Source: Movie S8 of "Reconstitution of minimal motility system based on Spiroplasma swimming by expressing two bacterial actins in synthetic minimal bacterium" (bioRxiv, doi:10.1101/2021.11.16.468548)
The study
Spiroplasma are wall-less helical bacteria that swim by switching the handedness of their helix. Their internal ribbon-like cytoskeleton contains fibril protein (related to nucleosidases) and five bacterial actins, SMreB1 to SMreB5. The authors put genes for these proteins from Spiroplasma eriocheiris, in various combinations, into JCVI-syn3.0B (syn3B), a synthetic minimal bacterium that is normally roughly spherical and non-motile, and examine cell shape and behaviour.

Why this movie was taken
It belongs to the part on the role of fibril, a major component of the ribbon. The syn3B cells carry genes for fibril, SMreB5 and SMreB4 (label "Fibril-5-4"), for comparison with cells carrying only the two SMreBs. It is a single greyscale light-microscopy panel, probably phase contrast as elsewhere in the paper, with no fluorescent marker described. The printed clock runs from 0.0 to 10.0 s over 300 frames, about 0.033 s apart. Scale bar 3 µm.

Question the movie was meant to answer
What shape do syn3B cells expressing fibril with SMreBs 5 and 4 have, and how, if at all, do they behave over 10 s?

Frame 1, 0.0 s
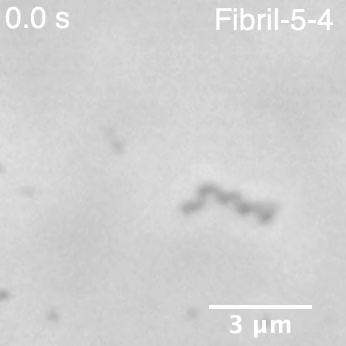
The syn3B cell in view has no peptidoglycan wall, so its shape depends on its membrane and whatever scaffold lies beneath it. Without added genes, syn3B is roughly spherical and does not swim. This cell instead carries three Spiroplasma components: fibril, a major ribbon protein, and the bacterial actins SMreB5 and SMreB4. In Spiroplasma, the ribbon runs along the inside of the helical cell, and swimming comes from switches in helix handedness that travel along the body. Fibril is thought to set the helical form, while the SMreBs, which are ATPases, probably supply the force. The experiment asks what shape this trio gives a minimal cell, whether it moves, and, by comparison with SMreB5 and SMreB4 alone, what fibril adds.

At the start the cell is already a thin filament, about 3 µm from end to end, with bends repeating roughly every 0.7 µm. That is what a helix would look like in projection, so the foreign proteins have probably assembled into a curved, membrane-linked scaffold. The axis also kinks about a third of the way along, so the helix is irregular or the body is flexed. One frame cannot reveal handedness or activity; later frames must separate active shape change from Brownian wobbling.

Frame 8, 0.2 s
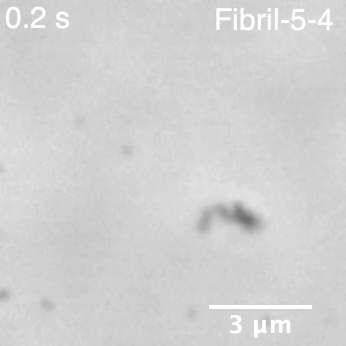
The cell passes a bend along its body within a fifth of a second. The kink seen about a third of the way along at the start moves toward the far end: by about 0.13 s the arm behind it has lengthened from about 0.9 to 1.4 µm (near 4 µm/s), while the arm beyond has shortened from about 1.9 to 0.5 µm. The shortening is faster than the lengthening, so the part beyond the kink probably also tilts or folds, and the projected length falls from about 3 to 2 µm. One half is then short and dense, the other thin and wavy.

By 0.2 s the thin end, from which the first kink came, has hooked, so a second bend may be starting there. In Spiroplasma, kinks are boundaries between left- and right-handed helix that start at the front and run back (PMC8432965). An SMreB-driven switch in the scaffold could do the same here, but handedness is unresolved. Thermal tumbling of a rigid filament would not move a bend along it. There is no clear swimming yet: the cell's middle shifts about 0.4 µm, no more than nearby particles.

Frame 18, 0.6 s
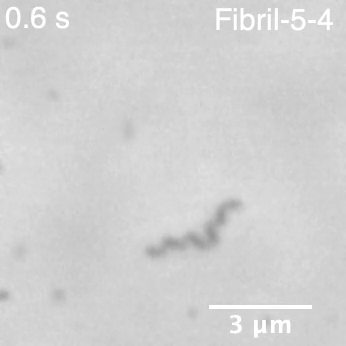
The cell keeps passing bends along its body from the same end. The hook near the thin end at 0.2 s moves along the filament, with the arm behind it lengthening, until only a short arm remains beyond the bend at about 0.5 s; it then largely opens out. Before it has gone, another kink appears near the end where the first two began and reaches about mid-body by 0.6 s. All travel the same way at several micrometres per second, a new one starting roughly every quarter of a second.

The dense half also opens into thin, wavy body and the cell regains a span of about 3 µm, so it was probably folded or tilted. In Spiroplasma, too, a new kink forms at the tip when the leading kink is about to reach the far end (PMC13310574); here handedness is unresolved, but an SMreB-driven switch in the scaffold is plausible. The cell's middle shifts a little over 1 µm opposite to kink travel, as propulsion would predict, although unfolding and drift may contribute.

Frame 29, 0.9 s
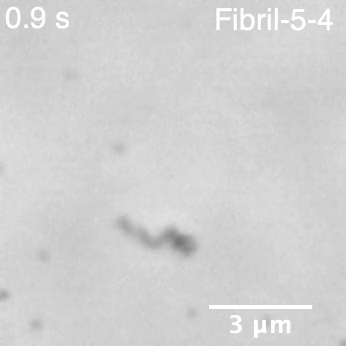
The cell completes the kink that was at mid-body. The bend runs on along the filament in the same direction as the earlier ones: the arm beyond it shortens from about 1.3 to 0.7 µm in roughly 0.13 s (near 5 µm/s), and by about 0.8 s the body is almost straight. Short-pitch bends persist throughout, so the scaffold appears to keep its helical form as the kink passes. A repeated, one-way wave is hard to explain by random thermal flexing and fits a scaffold switching progressively from one end, perhaps driven by SMreB.

Meanwhile the leading end advances by nearly 1 µm, again opposite to kink travel. Nearby particles scatter in different directions, which argues against bulk flow and strengthens the case for propulsion.

The next kink follows at once, this time partly out of the focal plane. The leading end blurs from about 0.7 s, and the blurred stretch grows rearward up to a dense node. The sharp arm beyond that node then shortens from about 1 to 0.35 µm between 0.8 and 0.9 s, as the leading half comes back into focus, thin and wavy.

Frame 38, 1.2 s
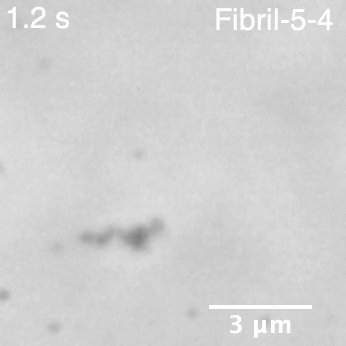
The cell makes another forward stride, shifting about 1 µm in 0.3 s with the same end leading. It first shortens slightly, to a little over 2 µm. Then the leading half opens forward while the dense rear unfolds into wavy body almost in place, taking the span to about 3 µm. Only after that does the trailing end draw in, closing into a new dense region with a short arm beyond it.

Another bend from the leading end probably accounts for this. It sits about 0.5 µm behind the leading end at 1.1 s, then lies progressively further back, at roughly 5 µm/s relative to the body or faster, while barely moving in the surrounding fluid. Body advancing past a nearly fixed bend fits drag-based propulsion. The final dense fold bends the opposite way in projection, perhaps because the body rolled, so its identity with that bend is uncertain.

Several free particles drift the other way, so the cell is not simply carried by flow. In 1.2 s it has moved about 3 µm in one general direction. Which protein supplies the force remains unresolved.

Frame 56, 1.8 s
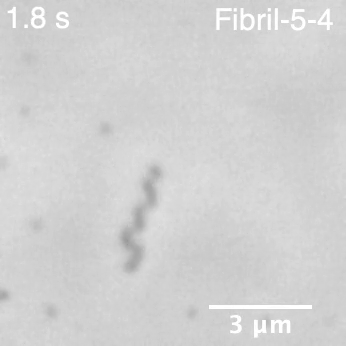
The cell turns through roughly 100° by folding up and reopening along a new axis. First the bend left from 1.2 s runs off the trailing end: the short arm beyond it shrinks from about 0.7 µm to nothing by 1.33 s, so that dense fold was probably a kink finishing. Within the next 0.03 to 0.07 s the thin leading half swings back sharply, leaving a short arm beyond a tight bend, and by 1.5 s the body is a dense rod about 1.4 µm long. A thin, wavy arm then grows out of this mass while the fold recedes toward the other end, and by 1.8 s nearly the whole filament is open, about 3 µm long.

If that arm is the old leading end, another kink has probably run front to rear, with the body following the redirected front. In Spiroplasma, cells also change direction often. The ends cannot be tracked securely through the compact stage, though, and a folded cell rotates more easily by Brownian motion.

The unfolding end moves about 1.1 µm and the other recoils about 0.4 µm, so much of this is extension rather than swimming. The 0.6–0.8 µm waves return, suggesting an elastic scaffold that keeps its helical form through severe bending.

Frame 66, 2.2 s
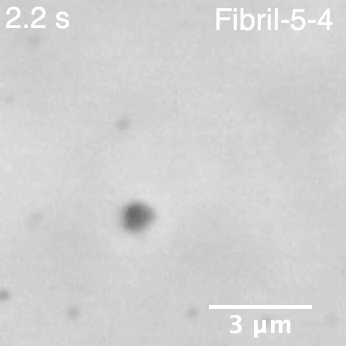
The cell starts a new bend at the end that has just led the unfolding, and this bend reaches the far end before the body packs into a dense spot. That end curls into a broad hook within about 0.03 s. By 1.9 s a dense node lies between two thin arms, and the arm beyond it shortens from about 1.2 to 0.2 µm by 2.0 s, while the arm behind lengthens slightly to about 1 µm and keeps its short waves. This is the same sense of travel as the fold that receded before 1.8 s. The dense node suggests body tilted out of the image plane, which probably inflates the apparent speed (near 10 µm/s).

The remaining arm then vanishes within about 0.07 s after 2.1 s, leaving a dark, round outline about 0.9 µm across. Folding, an end-on view or defocus could each give this, since the spot is wider than the open helix. Rounding up into a sphere like unmodified syn3B cannot yet be excluded; prompt reopening with the same waves would argue against it. The cell's centre barely moves sideways, but swimming along the viewing axis would be invisible here.

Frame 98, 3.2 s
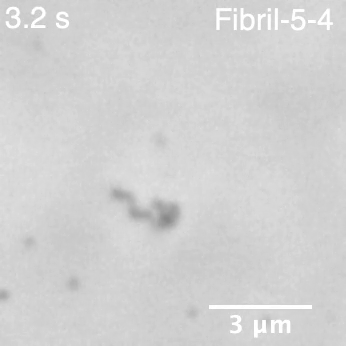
The cell reopens almost at once: within about 0.03 s of the dense spot at 2.2 s, two arms of nearly 0.9 µm spread from it in a V. Rounding into a sphere is now ruled out, and folding explains the spot better than a simple end-on turn. One arm draws back in and the body coils into a ring roughly 0.8 µm across. From about 2.4 s a faint, wavy arm, probably partly out of focus, grows out of the ring to more than 1 µm.

By 2.6 s a short arm also projects from the ring's other side, so both ends are visible and the loop has moved toward the short one. The long arm's tip then curls, giving a C by 2.7 s, which looks like one bend finishing as the next starts at the opposite end. The body packs into two lobes and then paired loops about 1.5 µm long, where the ends are lost. Shortly after 3.1 s a new arm of about 1.4 µm springs out on the opposite side, its steps again about 0.7 µm apart.

The cell advances only about 0.5 µm, so this looks like repeated bending and reorientation rather than a swimming stride. The scaffold tolerates tight looping and recovers its waves within fractions of a second.

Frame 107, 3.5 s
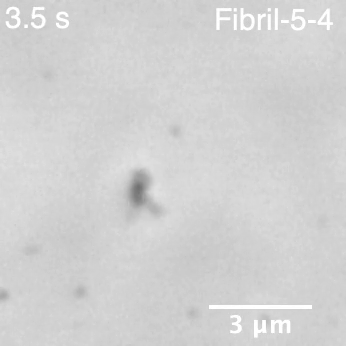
The cell appears to finish one bend and start another from the opposite end, which supports the repeated, one-way cycle seen in the first second. Between 3.2 and 3.3 s the looped half shrinks to a short arm beyond a V-shaped bend, then opens out. The cell is briefly an almost straight, wavy filament about 2.7 µm long, with steps of 0.6–0.75 µm. Meanwhile the far tip advances about 0.5 µm, opposite to the apparent bend travel, though unfolding contributes.

That tip then blurs, and the front half swings into a dense rod within about 0.07 s. The straight arm behind it shortens from about 1 to 0.65 µm between 3.43 and 3.53 s (roughly 3.5 µm/s, slower than before), its free end drawing in while the junction hardly moves. This fits the body feeding through a kink, perhaps made by SMreB-driven switching, but out-of-plane tilt could also shorten the arm. A faint second arm may be the folded front emerging out of focus; handedness remains unresolved.

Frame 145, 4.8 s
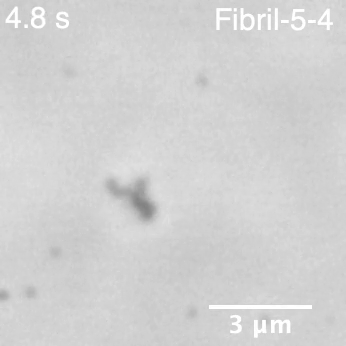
The cell finishes one bend and starts the next from the same end, as at 3.4 s, but makes little headway: its middle ends only about 0.2 µm from where it was at 3.5 s. By 3.6 s the straight arm has been drawn in and the faint second arm has come into focus, so that arm was the folded front emerging. It lengthens from about 0.6 to 1.4 µm by 3.9 s, with steps of 0.7–0.8 µm, as the dense mass shifts toward the other end. The fold then passes to the emerging end: by 4.0 s a dense node sits there and a wavy arm of about 1.5 µm points the opposite way. That arm draws into the node within about 0.13 s, faster than before, so tilt probably adds to kink travel.

The body then packs into changing compact forms whose ends cannot be followed. By 4.7 s it has opened into a C, about 2.7 µm along its length with a free end at each tip, and within 0.1 s the arms close up into the Y seen at 4.8 s. The Y is therefore one unbranched filament bent into a hairpin. SMreB-driven switching may make these folds, and repeated redirection may be cancelling forward strides.

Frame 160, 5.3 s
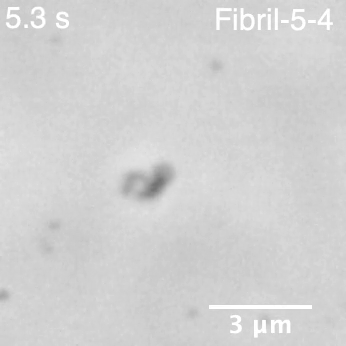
The cell unfolds one half as it folds the other, and the exchange is quick. The hairpin first packs into a dense mass by about 4.97 s. A thin arm beside it then lengthens from about 0.7 to 1.3 µm within roughly 0.17 s (near 4 µm/s, similar to the earlier kinks), again showing steps of about 0.7 µm. Meanwhile a short arm on the other side of the mass shrinks and is gone by 5.13 s. At 5.17 s the long arm's tip hooks, and within the next 0.07 s that arm is replaced by a dense lobe while the opposite half opens, ending as a loop beside a thick rod.

One kink leaving the body as another starts at the far end would produce this, perhaps through SMreB-driven switching. Both ends show during the exchange, which supports that reading, but the packed stage before it hides which end is which, and out-of-plane tilt could contribute.

The cell's middle shifts about 0.6 µm, but several free particles drift a similar or greater distance in roughly the same direction. Local flow could therefore explain the displacement, and this bout is better evidence for shape change than for propulsion.

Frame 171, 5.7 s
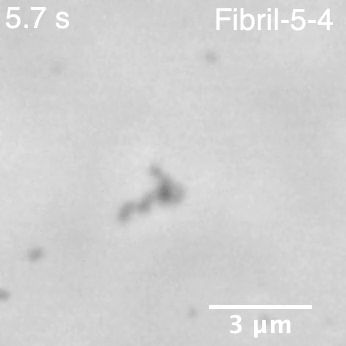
The cell unfolds and then shows its clearest bend travel since the first few strides. By 5.45 s the loop has opened as one thin prong lengthens and the other shrinks, leaving a dense rod about 1.9 µm long with a hooked tip. The bend at that hook then moves along the filament toward the far end. The arm behind it grows from about 0.5 to 1.5 µm in 0.2 s (near 5 µm/s, as before), while the part beyond shortens to a dense lobe and an arm of about 0.7 µm.

Because one tip stays almost in place, out-of-plane tilt alone explains this poorly. A kink moving through the scaffold, probably by SMreB-driven switching, fits better. The new arm again steps every 0.6–0.7 µm, so the helical form persists behind the kink. The ends were lost earlier, so this need not be the end where the first kinks began.

The cell's middle shifts only about 0.3 µm, less than some free particles, so this bend brings no evident stride.

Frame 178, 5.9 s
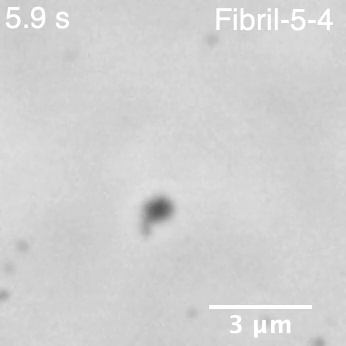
The cell appears to finish the bend that was under way, then folds into a compact form. The short arm beyond the bend disappears within about 0.07 s, leaving a rod about 1.8 µm long. This is what a kink running off the far end would look like, although tilt could also hide the arm. A thin, blurred arm then makes an L with the dense rod; it appears within one frame, so it is either the other arm swung sharply out of focus or a different stretch of body emerging.

Next, that arm shortens from about 1 to 0.5 µm in roughly 0.1 s while its tip hardly moves. The rest packs into a dark spot about 0.9 µm across, as at 2.2 s, so the filament is probably folding over itself or turning end-on. Because the arm's identity is uncertain, this bout neither supports nor contradicts one-way travel.

The dense mass moves about 0.5 µm, against the drift of several free particles, but gathering toward a nearly fixed tip explains this without swimming.

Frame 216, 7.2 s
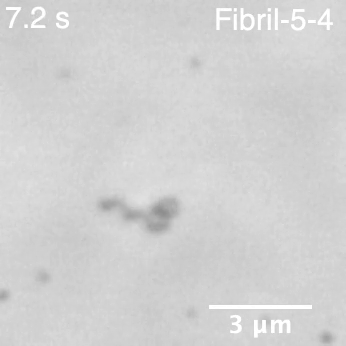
The cell stays packed for about two thirds of a second and then reopens, its longest compact spell so far. The last short arm is gone by 6.0 s, leaving a dense body about 1 µm across. This loosens by 6.3 s into a boxy form with pale gaps, then a ring about 1.1 µm wide at 6.5 s. That ring is much wider than the open helix, so the filament is probably curled into a loop, and folding now looks likelier than simply turning end-on.

By 6.7 s the loop has broken into a crooked filament with a short arm, which packs again briefly at about 6.8 s. By 7.0 s an arm points the opposite way, and by 7.2 s it is about 1.4 µm long, with steps near 0.75 µm beside a still-looped half. The scaffold thus regains its helical form after tight packing. An SMreB-driven kink could exchange the arms, but the ends are lost in the folds, and rotation could contribute. The looped part stays nearly in place, so this bout brings no evident swimming.

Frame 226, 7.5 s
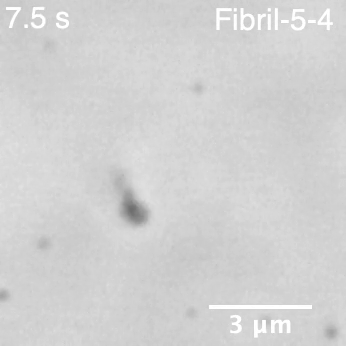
The cell again finishes one bend and starts another from the opposite end, repeating the exchange seen at 3.5 s and supporting one-way, end-to-end kink travel. The loop opens into a hook and then a V. The arm beyond the V shortens from about 1 to 0.6 µm in roughly 0.07 s (about 6 µm/s), leaving a nearly extended filament with steps near 0.65 µm.

By then the other end has blurred out of focus, and within about 0.07 s it folds into a dense junction with a faint arm beyond. The straight arm, about 1.2 µm long, draws into this junction and disappears by 7.5 s, while the junction stays almost still and the faint arm lengthens slightly. This fits the body feeding through a kink, probably made by SMreB-driven switching, although tilt may add to the shortening.

The cell's middle shifts about 0.5 µm, opposite to kink travel, but free particles scatter further, so propulsion is only suggested.

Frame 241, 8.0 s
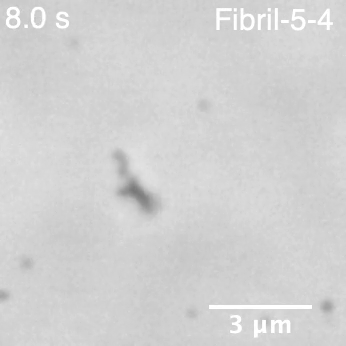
The cell carries the bend from 7.5 s further along its body, then starts another from the same end. By 7.7 s the faint arm has come into focus and lengthened to about 2.1 µm, while the dense mass opens into a short arm of about 1 µm beyond a sharp bend. This is how a kink nearing the far end would look, and it supports one-way travel in this bout. The apparent speed since 7.6 s, near 8 µm/s, is probably inflated by the arm tilting into the image plane.

Behind the bend the helix shows evenly spaced steps of about 0.7 µm, so the scaffold recovers its form as the kink passes, perhaps by SMreB-driven switching.

By 7.8 s the cell spans about 3 µm and its long-arm tip, where the last kink began, blurs and hooks. A dense node is mid-body by 7.9 s, and the arm beyond it shortens from about 1.4 to 0.5 µm by 8.0 s, passing through a Y as at 4.8 s. So the Y's shrinking prong is probably the far end being drawn through a new kink, although the node forms partly out of focus. The middle shifts about 0.5 µm, no more than some free particles, so propulsion is not demonstrated.

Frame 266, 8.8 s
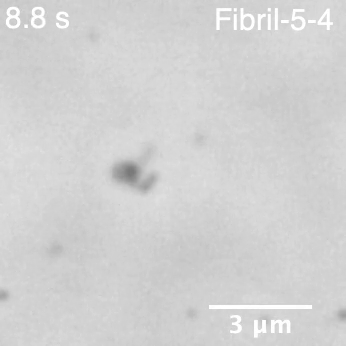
The cell keeps refolding without fully reopening. It packs by 8.1 s into a dense triangle about 1.2 µm across, opens by 8.3 s to roughly 2 µm with an arm at one end and a loop at the other, then packs again by 8.4 s. The arm and loop fit the earlier reading that the Y was one folded filament, not a branched cell.

A thin arm then grows out of the dense mass, its tip moving from about 0.6 to 1.3 µm from the mass's centre between 8.47 and 8.67 s (near 3.5 µm/s), while the mass thins into a short rod. The arm's tip hooks, and by 8.73 s the cell has packed again. This is what a kink moving away from the free end, then a new one starting there, would look like. A sharply hooked arm and a fainter one, probably out of focus, follow, and may be the filament's two ends emerging from a coiled middle. SMreB-driven switching could cause the refolding, but rotation may contribute, and no kink can be followed from end to end.

The cell's middle shifts only about 0.4 µm while some free particles drift nearly 1 µm, so this bout shows bending without demonstrable propulsion.

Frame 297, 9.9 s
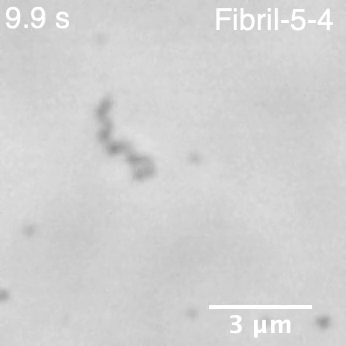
The cell goes through two more rounds of folding and reopening, and each looks like a kink passing from the same end to the other. In the first, the hooked arm draws into the dense mass by 9.0 s while the faint arm comes into focus and lengthens, until by 9.2 s the cell spans about 2.3 µm, hooked at both ends. In the second, the blurred hook gives way by 9.3 s to a dense node mid-body, and the arm beyond it shortens from about 0.9 µm to nothing by 9.4 s. The blurred arm then returns to focus and lengthens to about 1.5 µm by 9.7 s, the dense remainder uncoiling into a terminal hook. By 9.9 s another kink lies mid-body.

Steps of 0.6–0.7 µm return each time. SMreB-driven switching probably powers this, but tilt contributes, and the ends blur during each fold.

The cell's middle shifts nearly 1 µm, but one-sided unfolding explains much of that, and some particles drift as far.

Over nearly 10 s, this cell stays filamentous and bends repeatedly, with propulsion best supported in the first strides. This movie alone cannot tell whether fibril adds to what SMreB5 and SMreB4 do.

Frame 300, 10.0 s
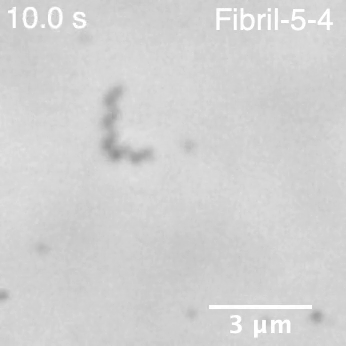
The cell ends the movie with two bends passing along its body in the same direction, the repeated one-way pattern seen in the first second. The terminal hook opens out within about 0.1 s, as the earlier kink runs off that end. Meanwhile the mid-body kink follows it. The arm behind lengthens from about 1.5 to 2 µm while the arm ahead shortens to about 1.1 µm (roughly 4–5 µm/s, as before), leaving a nearly right-angled L.

The kink itself barely moves in the fluid, and the tip of the long arm, the end from which the kinks come, advances about 0.4 µm the opposite way. This fits the body feeding through a kink, probably by SMreB-driven switching, with wavy form kept on both sides. Free particles move as far in various directions, however, so propulsion is only suggested here, and handedness remains unresolved.

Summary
This syn3B cell lacks a wall, so its shape depends on its membrane and the internal scaffold. Fibril, SMreB5 and SMreB4 probably form that scaffold, with the SMreB ATPases perhaps switching its curvature and fibril perhaps supporting it. The cell is a wavy filament about 3 µm long at 0.0 s, with bends repeating mostly every 0.6–0.75 µm, as a projected helix would look. From 0.0 to 1.2 s, kinks start at one end about every quarter second and run to the other at roughly 5 µm/s, while the body advances about 3 µm the opposite way. It then folds and reorients by 1.8 s.

After that it mostly folds and reopens, with compact spells near 2.2 s and from 5.9 to 6.5 s, a hairpin that looks like a Y at 4.8 s, and little net progress until about 9 s. Kinks running from one end to the other recur near 1.9–2.0, 3.3–4.1, 5.5–5.7, 7.3–8.0 and 9.2–10.0 s, some starting about half a second apart. It ends as an L, with wavy arms on both sides of a travelling kink, about 3.8 µm from its start.

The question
The movie answers this partly. Its shape answer is clear for this cell: a flexible, wavy, probably helical filament, seen best at 0.0, 1.8 and 10.0 s, rather than the usual syn3B sphere. The compact forms are temporary folds, because the same waves return.

The cell bends repeatedly throughout. One-way kinks favour active movement over thermal flexing, and propulsion is best supported from 0.3 to 1.2 s, when free particles show no common drift. Later displacement is hard to separate from drift and unfolding. Handedness switching is not resolved.

A cell with only SMreB5 and SMreB4, in another movie of the study, is also a wavy, kinking filament and moves about 7 µm in 10 s. Fibril is therefore not needed for either trait, as later work agrees (PMC13310574). The fibril cell was compact more often (about 14% against 3% of frames), but one cell of each kind cannot show that fibril caused this.

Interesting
1. Successive kinks usually seem to start at the same end. In Spiroplasma, kinks start at the tapered tip, where a dumbbell structure holds the ribbon (PMC8432965). Only three Spiroplasma proteins were added here, so the scaffold itself may be polar. Confidence is moderate early and lower later, because folding hides the ends. Labelling one end and tracking many cells in three dimensions would test this.

2. Kinks in focus move at about 3.5–6 µm/s, with faster values where the body tilts, while strides vary greatly. Switching speed may be set by the scaffold, and progress by how often kinks start and whether the body stays extended. Confidence is moderate for speed and low for cause. Varying viscosity or energy supply, or mutating each SMreB's ATPase site, could separate drag from chemistry.

3. The waves return within fractions of a second of tight folding. The scaffold may store its curvature elastically rather than reassemble each time. Confidence is moderate for recovery and low for mechanism. Bending de-energised cells with optical tweezers, with and without fibril, would test whether recovery is passive and whether fibril changes stiffness.

